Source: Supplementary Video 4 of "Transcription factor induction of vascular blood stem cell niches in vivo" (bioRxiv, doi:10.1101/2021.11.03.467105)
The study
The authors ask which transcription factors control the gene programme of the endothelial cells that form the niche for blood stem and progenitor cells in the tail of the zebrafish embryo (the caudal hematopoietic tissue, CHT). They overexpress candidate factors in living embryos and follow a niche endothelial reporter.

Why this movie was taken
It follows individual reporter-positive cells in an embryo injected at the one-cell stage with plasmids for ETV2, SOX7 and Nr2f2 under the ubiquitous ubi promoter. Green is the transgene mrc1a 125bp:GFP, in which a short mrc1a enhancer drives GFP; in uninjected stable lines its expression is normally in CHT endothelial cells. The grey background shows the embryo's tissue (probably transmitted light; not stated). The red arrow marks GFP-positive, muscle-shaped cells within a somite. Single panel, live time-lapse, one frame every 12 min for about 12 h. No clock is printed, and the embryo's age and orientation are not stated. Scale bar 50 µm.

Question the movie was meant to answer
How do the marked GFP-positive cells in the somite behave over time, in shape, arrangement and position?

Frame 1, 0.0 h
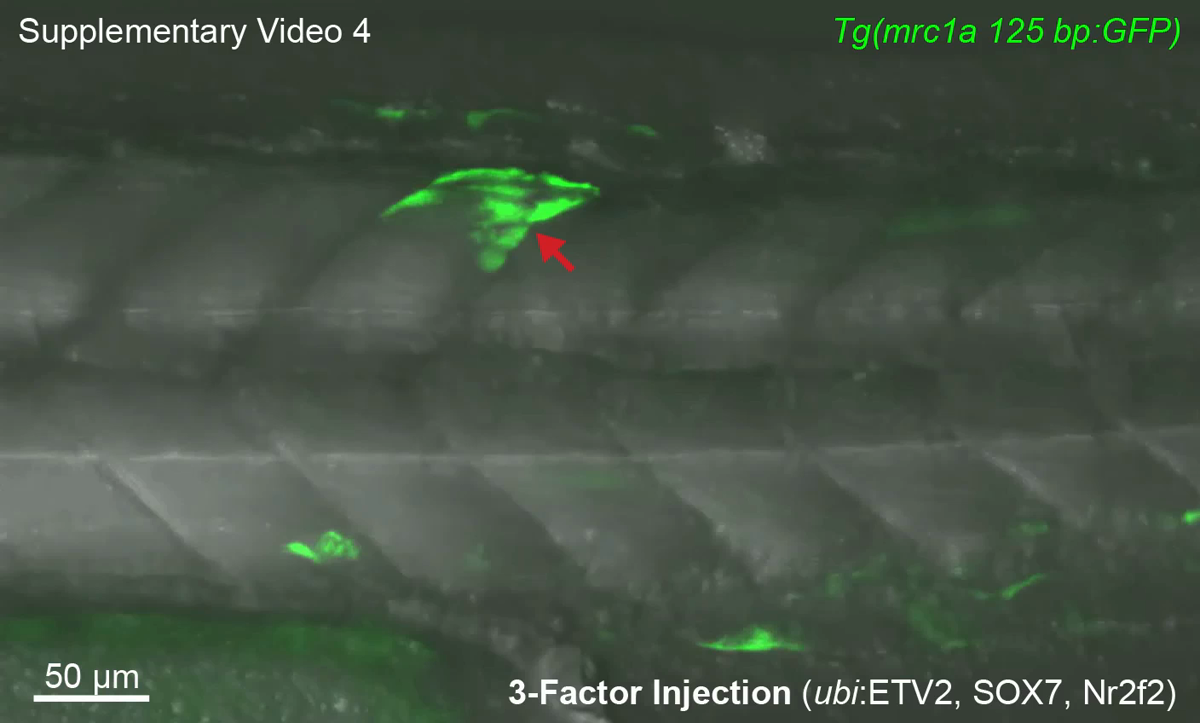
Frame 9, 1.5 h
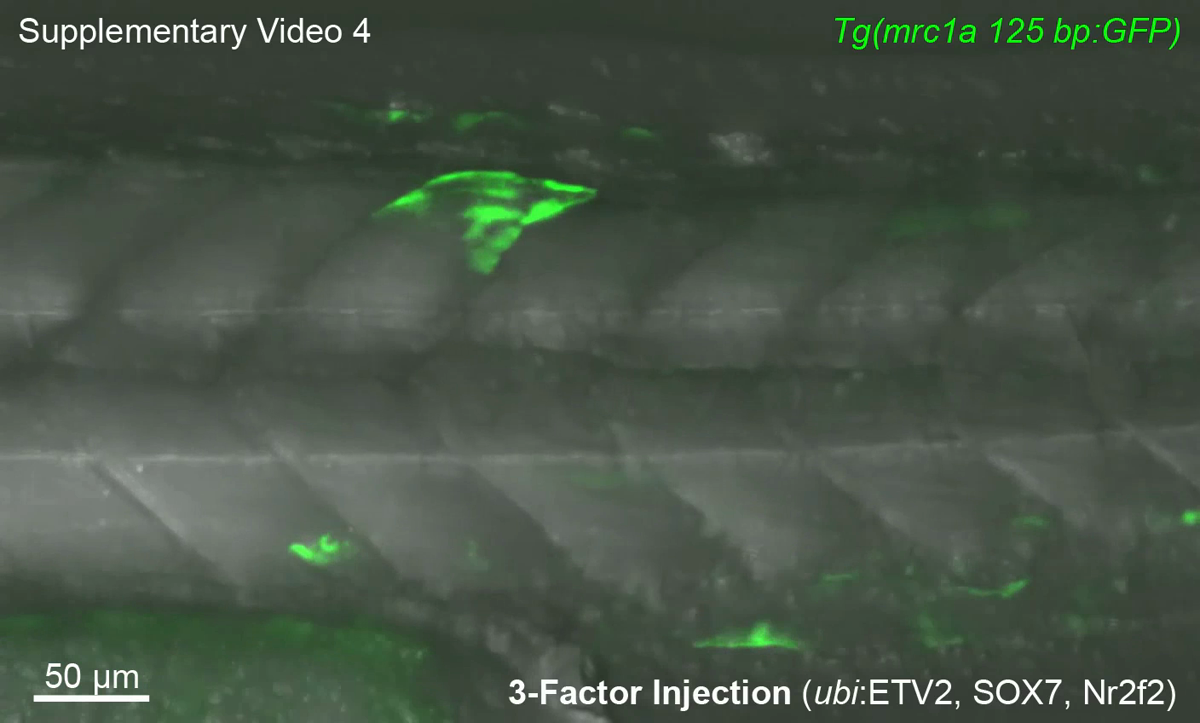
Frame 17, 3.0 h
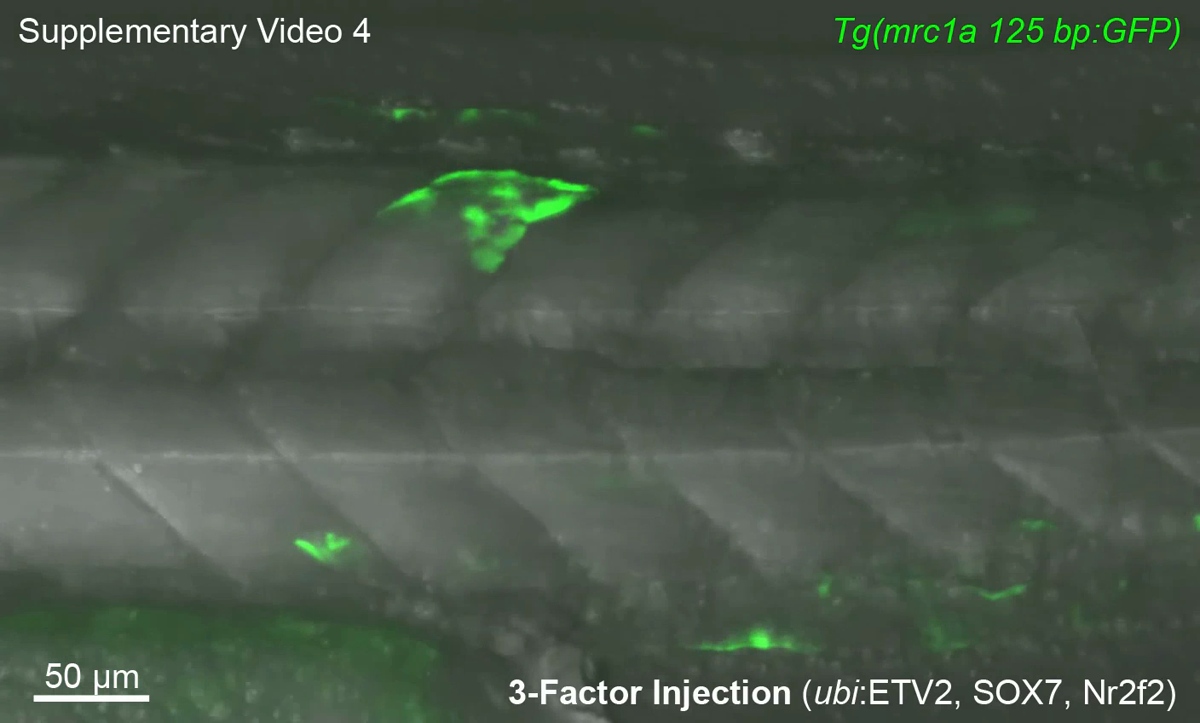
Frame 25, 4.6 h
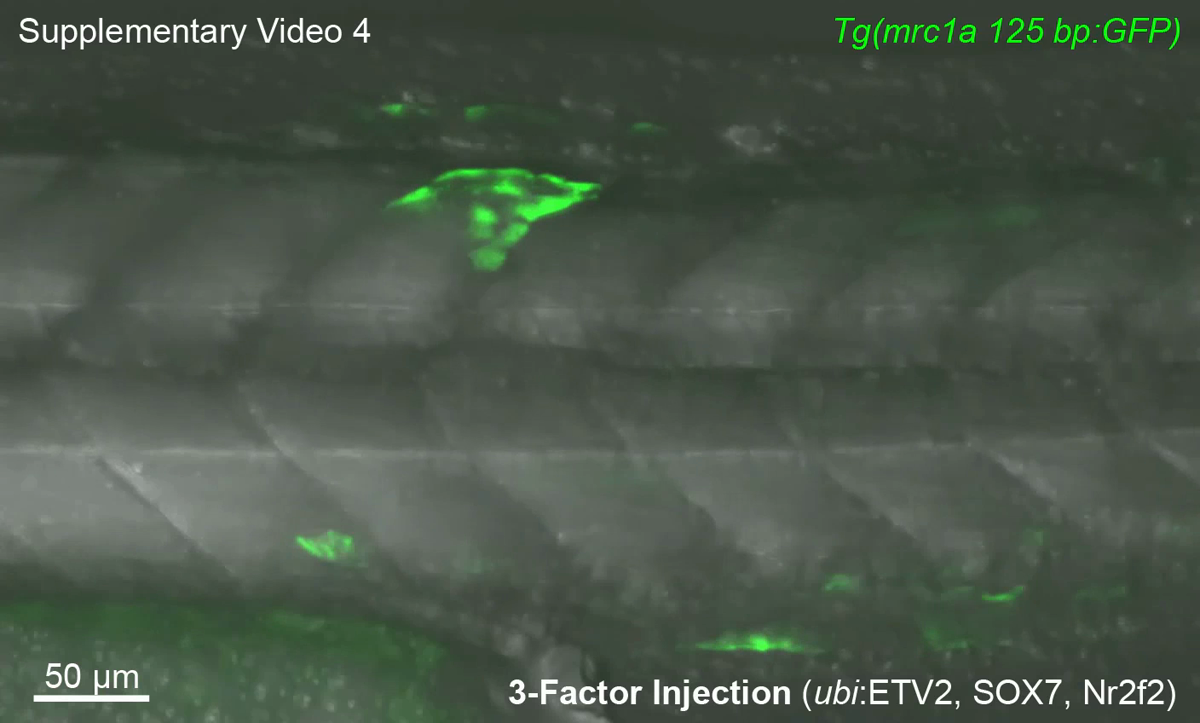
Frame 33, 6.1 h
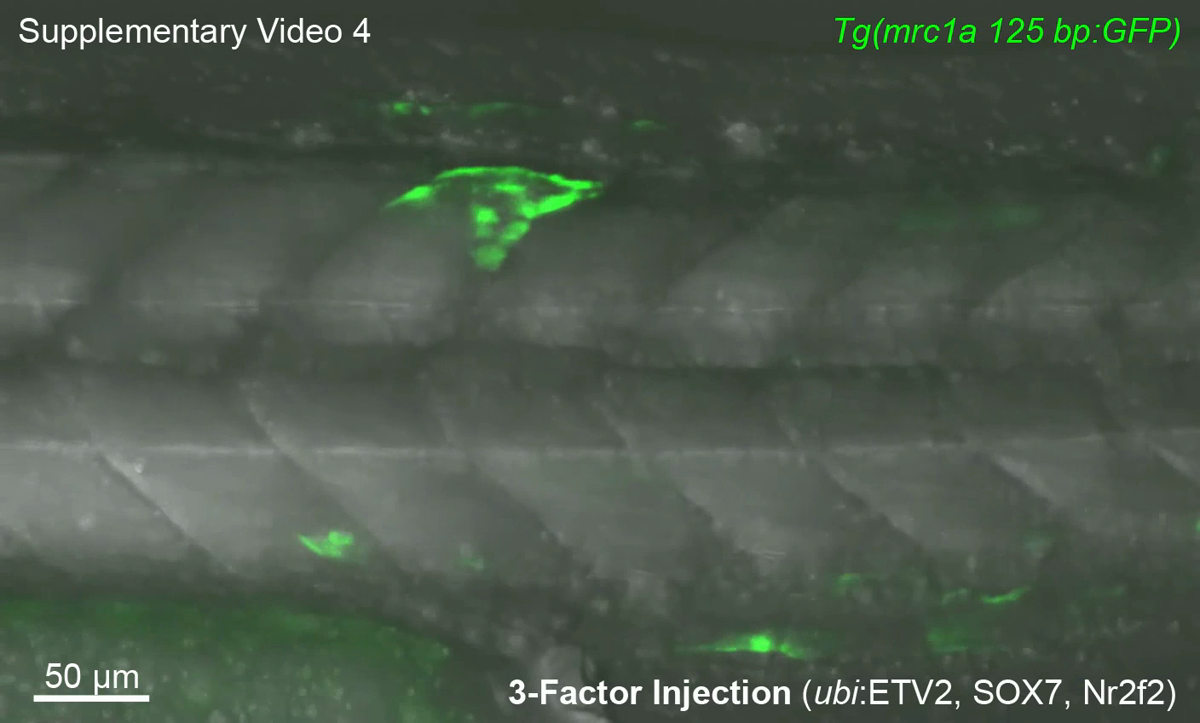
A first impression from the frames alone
A reporter-positive short cell rounds, brightens and is replaced by two bodies, as in a division. Frames: at 1.5-1.9 h the cell's GFP gathers into a compact bright mass. By 2.3 h an anterior body and a posterior thin one lie in its place, with a gap opening between them by 2.7-3.0 h. Knowledge: differentiated muscle fibres are normally post-mitotic, and muscle progenitors do divide near somite borders. Inference: either the enhancer is active in a cycling progenitor, or an altered cell has re-entered the cycle. If the factors act more easily on cycling cells, that would matter for how niche identity is imposed. Two overlapping cells pulling apart is the main alternative.

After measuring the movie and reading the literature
A reprogrammed somite cell appears to divide once
In one fish embryo given three blood-vessel factors, one glowing cell in a muscle block loses its protrusions, gathers into a bright mass and, within 12 minutes, becomes two equal halves that then spread apart, most likely a cell division, although no nucleus can be seen.

This movie has no nuclear marker, depth or lineage label, so mitosis and cell type cannot be tested directly. What follows is one event, in one cell, in one embryo.

The paper asks whether ETV2, SOX7 and Nr2f2 can turn other cells into the endothelium of the blood stem cell niche. In this embryo a cluster of reporter-positive cells lies in one dorsal somite. For 1.3 h one of them is irregular, with dim ragged protrusions. By 1.7-1.9 h the protrusions are gone and the cell is one continuous bright mass of about 134-145 µm2. At 2.1 h, one 12 min step later and in a frame the first reader did not see, there are two bodies of about 75 µm2, with equal GFP and a deep cleft. They then spread and separate. The anterior body stays distinct to 12 h; the posterior one is lost against a bright neighbour after about 4 h.

Applied to every GFP body in all 63 frame pairs, one split rule ranks this event the most equal at three thresholds. Neighbours losing contact sometimes reach ratios of 0.86 at low thresholds, but none above 0.41 at the strictest. Thresholding also finds a split in the blood-stem-cell movie, although that pair is less equal.

Some measurements count against a textbook division. The mass is irregular, not spherical; regional GFP rises 10-20% before falling; and the neighbour dims about 8%, hinting at a small focus change. Fragmentation looks different here, as Video 5 shows. Two overlapping cells parting remains the main rival. I put division at about 87%.

The cell was probably a muscle progenitor: the authors use that term for such cells, and these progenitors proliferate at myosepta. Another cell type is possible, and a fibre re-entering the cycle has no support. Etv2 raises proliferation in mouse embryoid bodies, but an effect of the factors is untested here. None of five other movies shows a clear repeat, most being too coarse to tell.

The paper reports division only for blood stem cells. The panel cited for this video, Extended Data Fig. 7d, shows something else; the matching still is 8a. The nearest known work converts zebrafish muscle to endothelium with Etv2, and the passages returned describe no dividing converting cell. What is left is one probable, unreported division of a niche-reporter-positive somite cell: a modest new case of a known behaviour. A histone reporter with a muscle lineage label at 2-3 min steps, and rates in unlabelled neighbours, would settle it.

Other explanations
Two overlapping cells pulling apart, about 8%: for, crowded 2D display, non-spherical mass, GFP rise, and adjacent cells in this cluster do lose contact with ratios up to 0.86; against, unbroken mass before, loss of protrusions, equal halves in one step. Needs nuclei to exclude.
Fragmentation or death, about 2%: Video 5 shows many small unequal vanishing pieces; here the anterior body lasts 10 h.
Focus, drift or display artefact, about 3%: slight neighbour dimming at f9-12, but the two-body state lasts and neighbours keep shape.
Within the division reading: ordinary endothelial, macrophage or neural-crest cell in or over the somite, about 20%, single reporter only; a post-mitotic fibre re-entering the cycle, about 10%, no supporting evidence, cell short and unlabelled.
Factors favour cycling cells, or cause division: untestable with one event and no rates.

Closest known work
Nearest: PMC3708712 (opened by search terms): Etv2 turns zebrafish fast muscle into functional endothelium. Same conversion; the passages returned for division, proliferation, EdU/BrdU and cell-cycle terms report no dividing converting cell (movies not viewed).
PMC6632013 (opened by search terms): review; external-cell-layer muscle progenitors are highly proliferative, proliferative events at myosepta. Same behaviour, no factors or niche reporter.
PMC6611806 (opened, abstract and introduction hits): Etv2 induction raised proliferation about 2.5-fold in mouse ES/embryoid bodies. Different system.
PMC10495111 (opened by search terms): bipotent somite progenitors; etv2:GFP+ cells round up and delaminate, so rounding alone is not division.
Left as new: one probable live division of an mrc1a-enhancer-positive cell in a 3-factor somite.

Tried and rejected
First ROI table and crop cut off the top of the cell; discarded. Transient-brightening search: this event ranked 2nd and 3rd of 15; the top item is at the last frame, where the moving baseline is one-sided. Its frame-43 item is a small positional jump, not a second split. Late ring shape of the anterior body is not a second division. Ventral crop missed its target. First Video 9 crop missed the cells (first part); repeated correctly. That Video 9 pair is already dumbbell-shaped from about frame 61 and splits unequally, so it shows the method detects a split but does not prove it separates division from parting cells. Journal version not found.

